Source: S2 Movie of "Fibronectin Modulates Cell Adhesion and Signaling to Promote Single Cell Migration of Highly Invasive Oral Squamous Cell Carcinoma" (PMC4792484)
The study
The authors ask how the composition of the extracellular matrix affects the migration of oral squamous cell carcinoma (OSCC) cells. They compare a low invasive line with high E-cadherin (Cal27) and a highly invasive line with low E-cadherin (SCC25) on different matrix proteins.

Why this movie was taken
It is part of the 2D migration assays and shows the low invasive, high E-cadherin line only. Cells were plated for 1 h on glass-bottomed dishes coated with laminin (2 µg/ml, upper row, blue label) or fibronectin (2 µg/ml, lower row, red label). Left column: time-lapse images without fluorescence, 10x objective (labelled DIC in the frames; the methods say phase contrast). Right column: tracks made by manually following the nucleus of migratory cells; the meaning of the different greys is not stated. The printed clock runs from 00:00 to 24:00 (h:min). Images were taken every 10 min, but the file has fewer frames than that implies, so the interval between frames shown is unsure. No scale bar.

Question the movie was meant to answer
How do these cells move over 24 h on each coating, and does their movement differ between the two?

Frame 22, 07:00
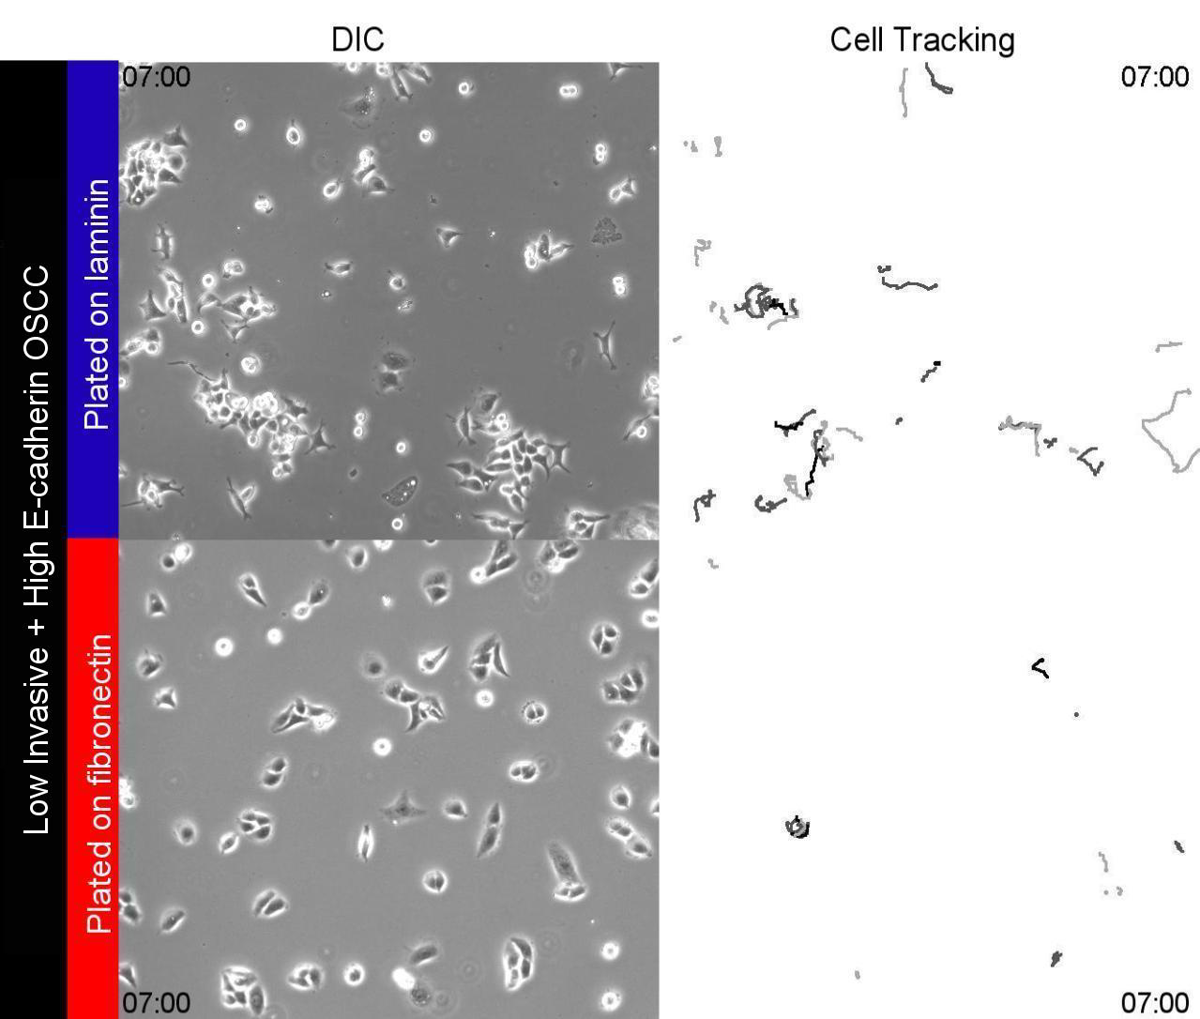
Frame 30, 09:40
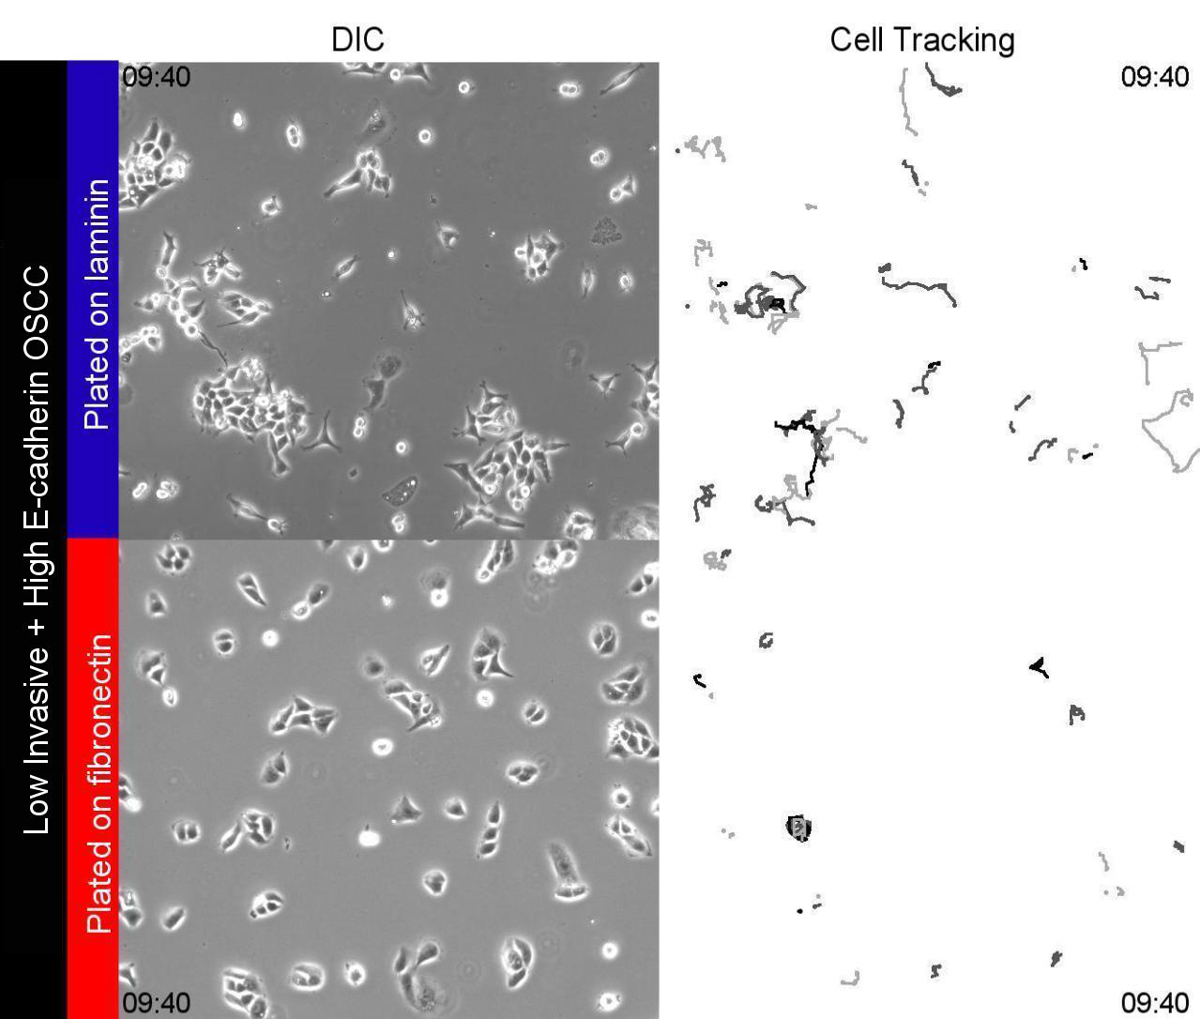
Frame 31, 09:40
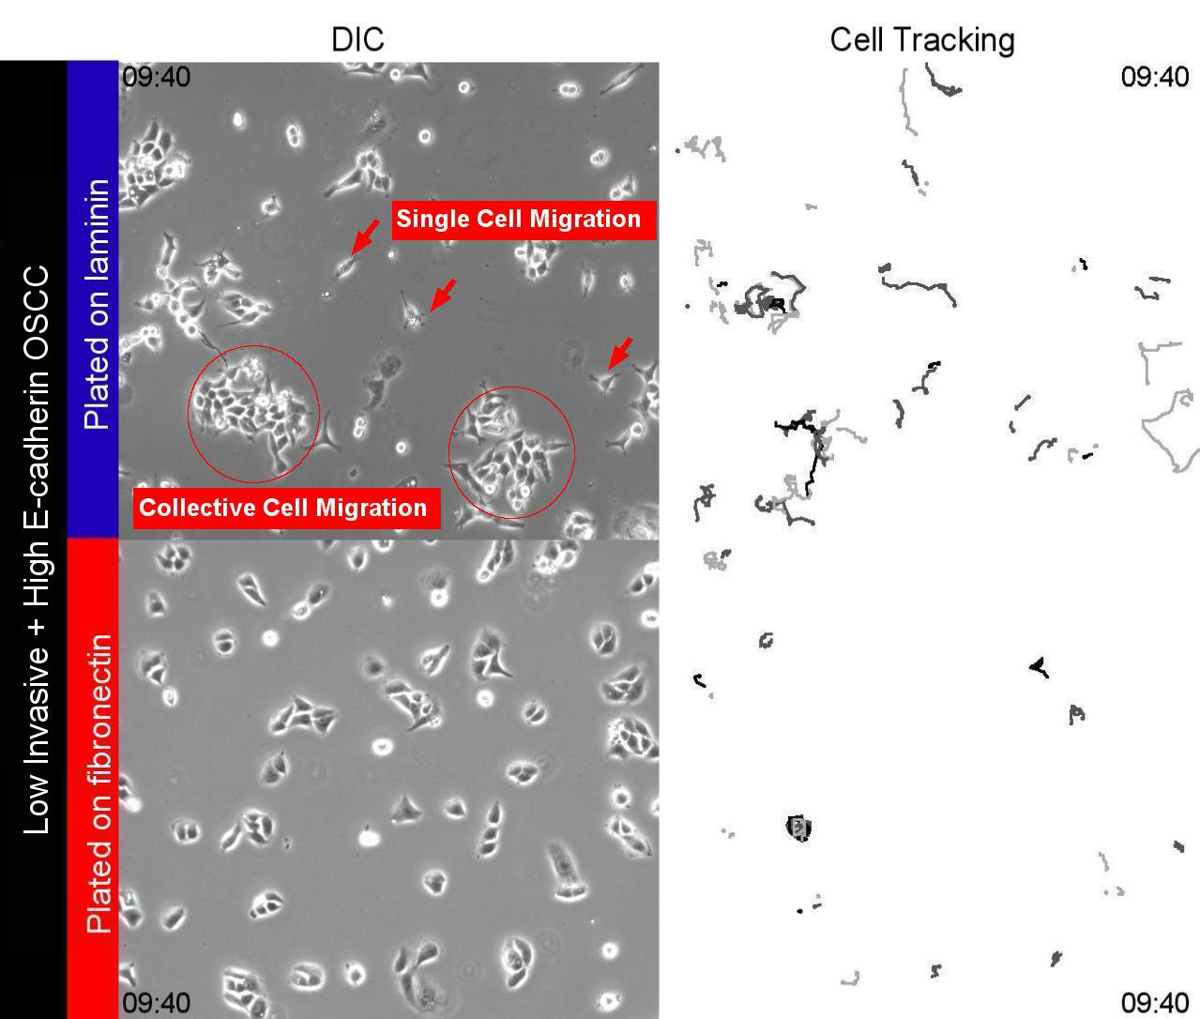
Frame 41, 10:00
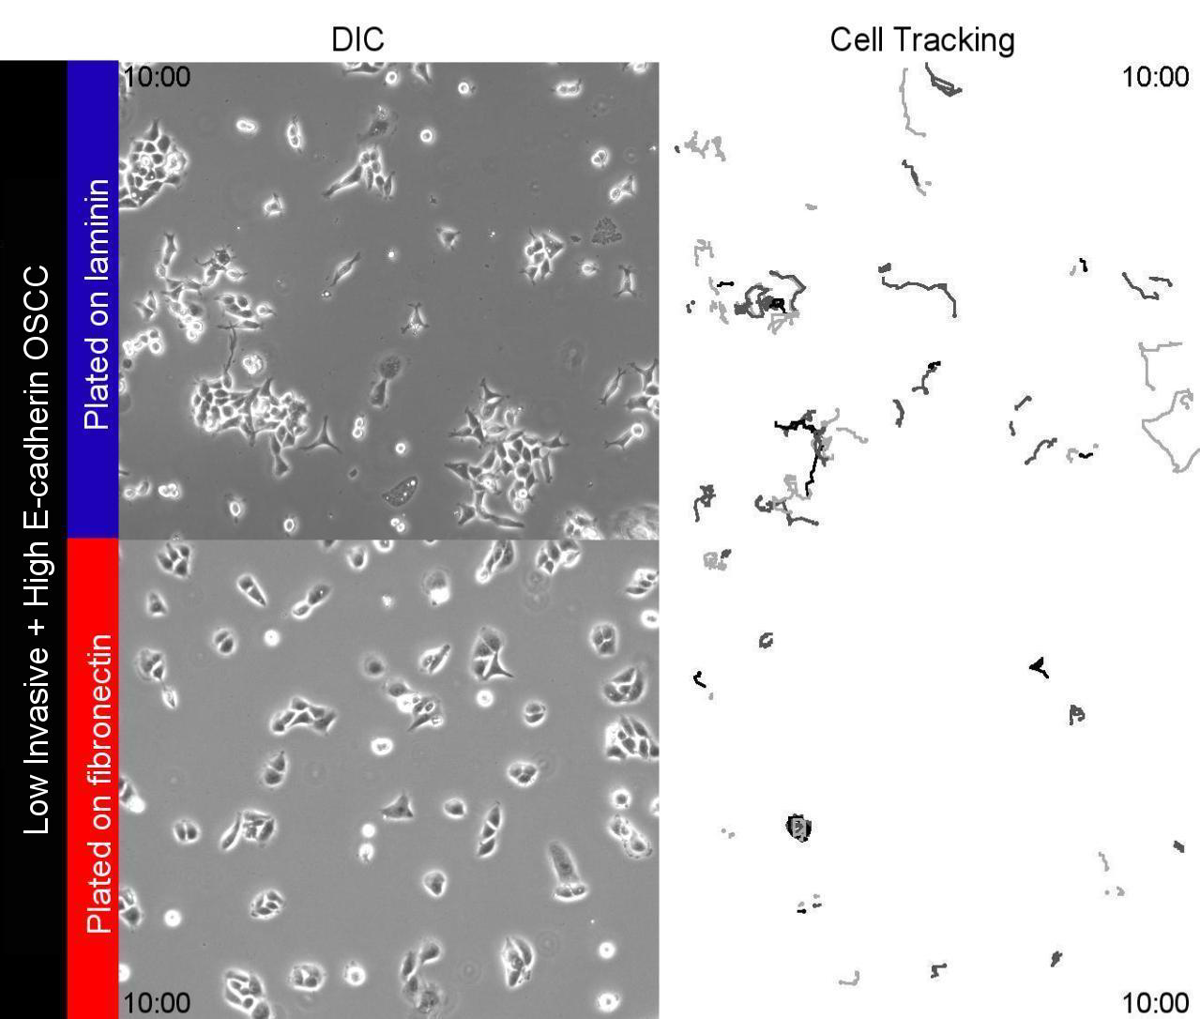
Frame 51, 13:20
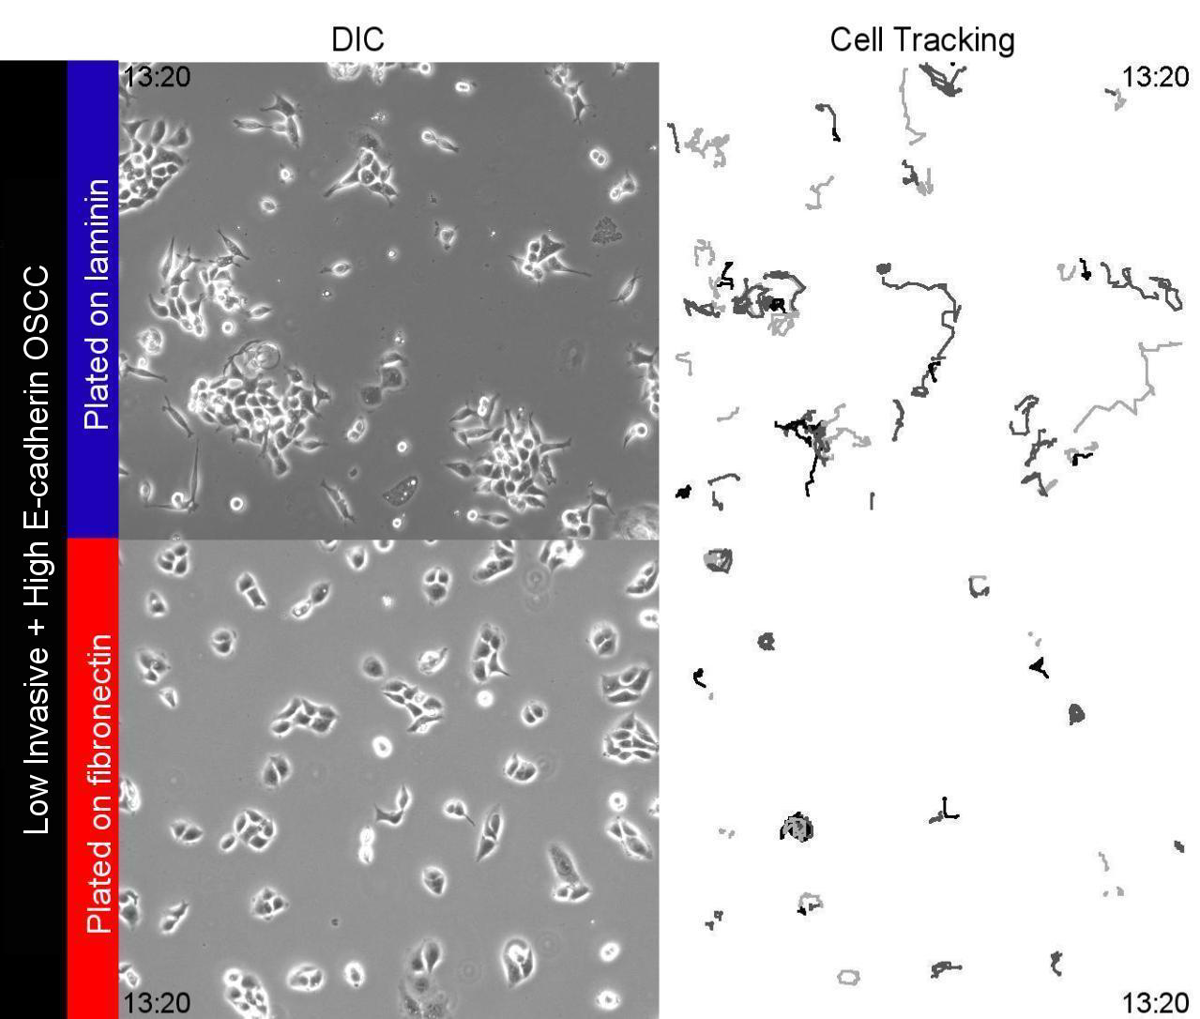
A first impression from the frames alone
A newly divided pair rotates persistently in one direction without travelling. The shared boundary of this pair swings the same way in 17 of 18 twenty-minute steps (07:00-13:00), nearly two turns, while a second pair on the same coating hardly turns. Nearby tracks thicken into rings. Rotation of cohesive epithelial colonies is known. What is less expected is that the handedness persists in a two-cell doublet on an unpatterned coating, starting straight after division. Inference: the cells on fibronectin are motile, but E-cadherin junctions turn opposed protrusions into torque, so displacement tracks understate their activity. A step near 90 degrees would make the direction ambiguous.

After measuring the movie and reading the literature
Sister cancer-cell pairs spin, pause and reverse
In one movie, 2 of 9 pairs of oral cancer cells on fibronectin spun in place for hours, in opposite directions and one of them reversing, and 1 of 2 pairs checked on Matrigel also spun, so the spinning is real but neither universal nor exclusive to fibronectin.

What the cause needs first, and lacks: no junction or Rac block, no fast imaging, no blind count per coating and no measured pair in the low E-cadherin line. What follows is what was seen.

When a low invasive oral carcinoma cell divides on fibronectin, its daughters sometimes turn around each other like a small wheel. I count 2 of 9 pairs on fibronectin (4 measured, 5 by eye). The first reader's pair is one. Born between 06:20 and 07:00, its boundary turns clockwise in 16 of 17 twenty-minute steps from 07:20 to 13:00, 2.3 turns, while its centre barely moves. Large steps leave direction ambiguous; slower stretches favour this reading.

The rest of the movie changes the story. At 13:00 the pair slows and reverses, turns anticlockwise for over two hours, dithers, then runs clockwise for two more turns. A second newborn pair wavers for two hours, then turns anticlockwise for most of 10:00-18:00. So handedness is neither fixed nor shared, and division alone does not start the motion: another newborn pair holds its axis for 15 h.

Fibronectin is not required. On Matrigel, in the row labelled low invasive, 1 of 2 measured pairs makes almost seven clockwise turns. Whether fibronectin makes spinning commoner was not counted.

The junction's sigmoid bend follows the turning direction in the two spinners (pooled rho -0.44, circular-shift p=0.002). Against this, the null is offset to -0.15 and the two non-spinners show weak same-sign values, so it is a lead only. Its sign appears opposite to the relation cited in PMC10259515.

The phenomenon is not new. The authors say these cells 'migrated collectively in circles' on this movie and propose reduced RhoA; Fig 1 shows higher speed with smaller excursion, as orbiting nuclei would give (the link is inference). Freely growing carcinoma colonies rotate with random handedness (PMC9943890), and a 2015 report known to me by title only concerns rotation of paired human keratinocytes.

So the observation holds for its window, persistence of handedness does not hold beyond it, the torque idea is plausible, and the role of E-cadherin is untested. Left as new are details: one reversal, mixed handedness, many non-spinning pairs and a Matrigel spinner. Imaging every 1-2 min with nuclear and junction labels, over many pairs on each coating, would test frequency and the bend rule.

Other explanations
1. Aliased or random rocking. Against: slow stretches, long runs, P2 and P4 negative by the same method. For: many steps over 70 deg. About 0.06.
2. Drift, stage rotation or frozen frames. Against: P1 and P3 turn in opposite directions at once, P2 and P4 hold still, repeats removed. Below 0.01.
3. Fixed cell chirality. Against: P1 and P3 differ, P1 reverses. About 0.05.
4. Fibronectin-specific response. Exclusivity is contradicted by the one Matrigel spinner, if the frame labels of S1 rather than its caption are right. Higher frequency on fibronectin was not counted: about 0.3.
5. Rotation triggered by division. Weakened: P1 starts within 20-40 min, P3 takes about 2 h, and P4 and other newborn pairs do not spin. About 0.15.

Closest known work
Nearest opened (passages read): PMC9943890. Unconfined T84 colon carcinoma colonies rotate persistently in small round clusters, either direction equally likely, and not in large irregular ones. Same: carcinoma, no pattern, random handedness. Different: larger colonies, no switching there.
PMC10259515 (passages read): zebrafish sibling hair-cell pairs turn up to 180 deg; it summarises in vitro pair rotation (Brangwynne 2000, Huang 2005, Leong 2013, Camley 2014) by motility, strong adhesion and confinement, with a yin-yang junction whose polarity matches handedness, S with anticlockwise. Here, by my sign, mirror-S goes with anticlockwise; unsettled.
PMC6904747 (searched): its reference list cites Tate 2015, 'Rotation is the primary motion of paired human epidermal keratinocytes', probably the nearest of all, known to me by title only; no PMC copy found.
PMC4686989 (passages): model of coherent rotation under confinement. PMC3628097 (searched): no mention of rotation. PMC4792484: the source paper.
Left as new: only details for this line, namely one reversal, mixed handedness, non-spinning siblings, a Matrigel spinner, and a weak bend-direction link.

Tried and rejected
Roundness as a moment-to-moment predictor of turning: not supported, and opposite in P2 and P4. Reading direction from the authors' tracks: lines overlap, so they give no clean 360 deg angle. The two nuclei were not followed by identity. Fixed chirality and fibronectin exclusivity: contradicted. Bend-direction link: not specific to spinners, since P2 and P4 give weak same-sign values. Two laminin pairs were seen by eye only: one poorly spread pair rocks back and forth, the other separates.

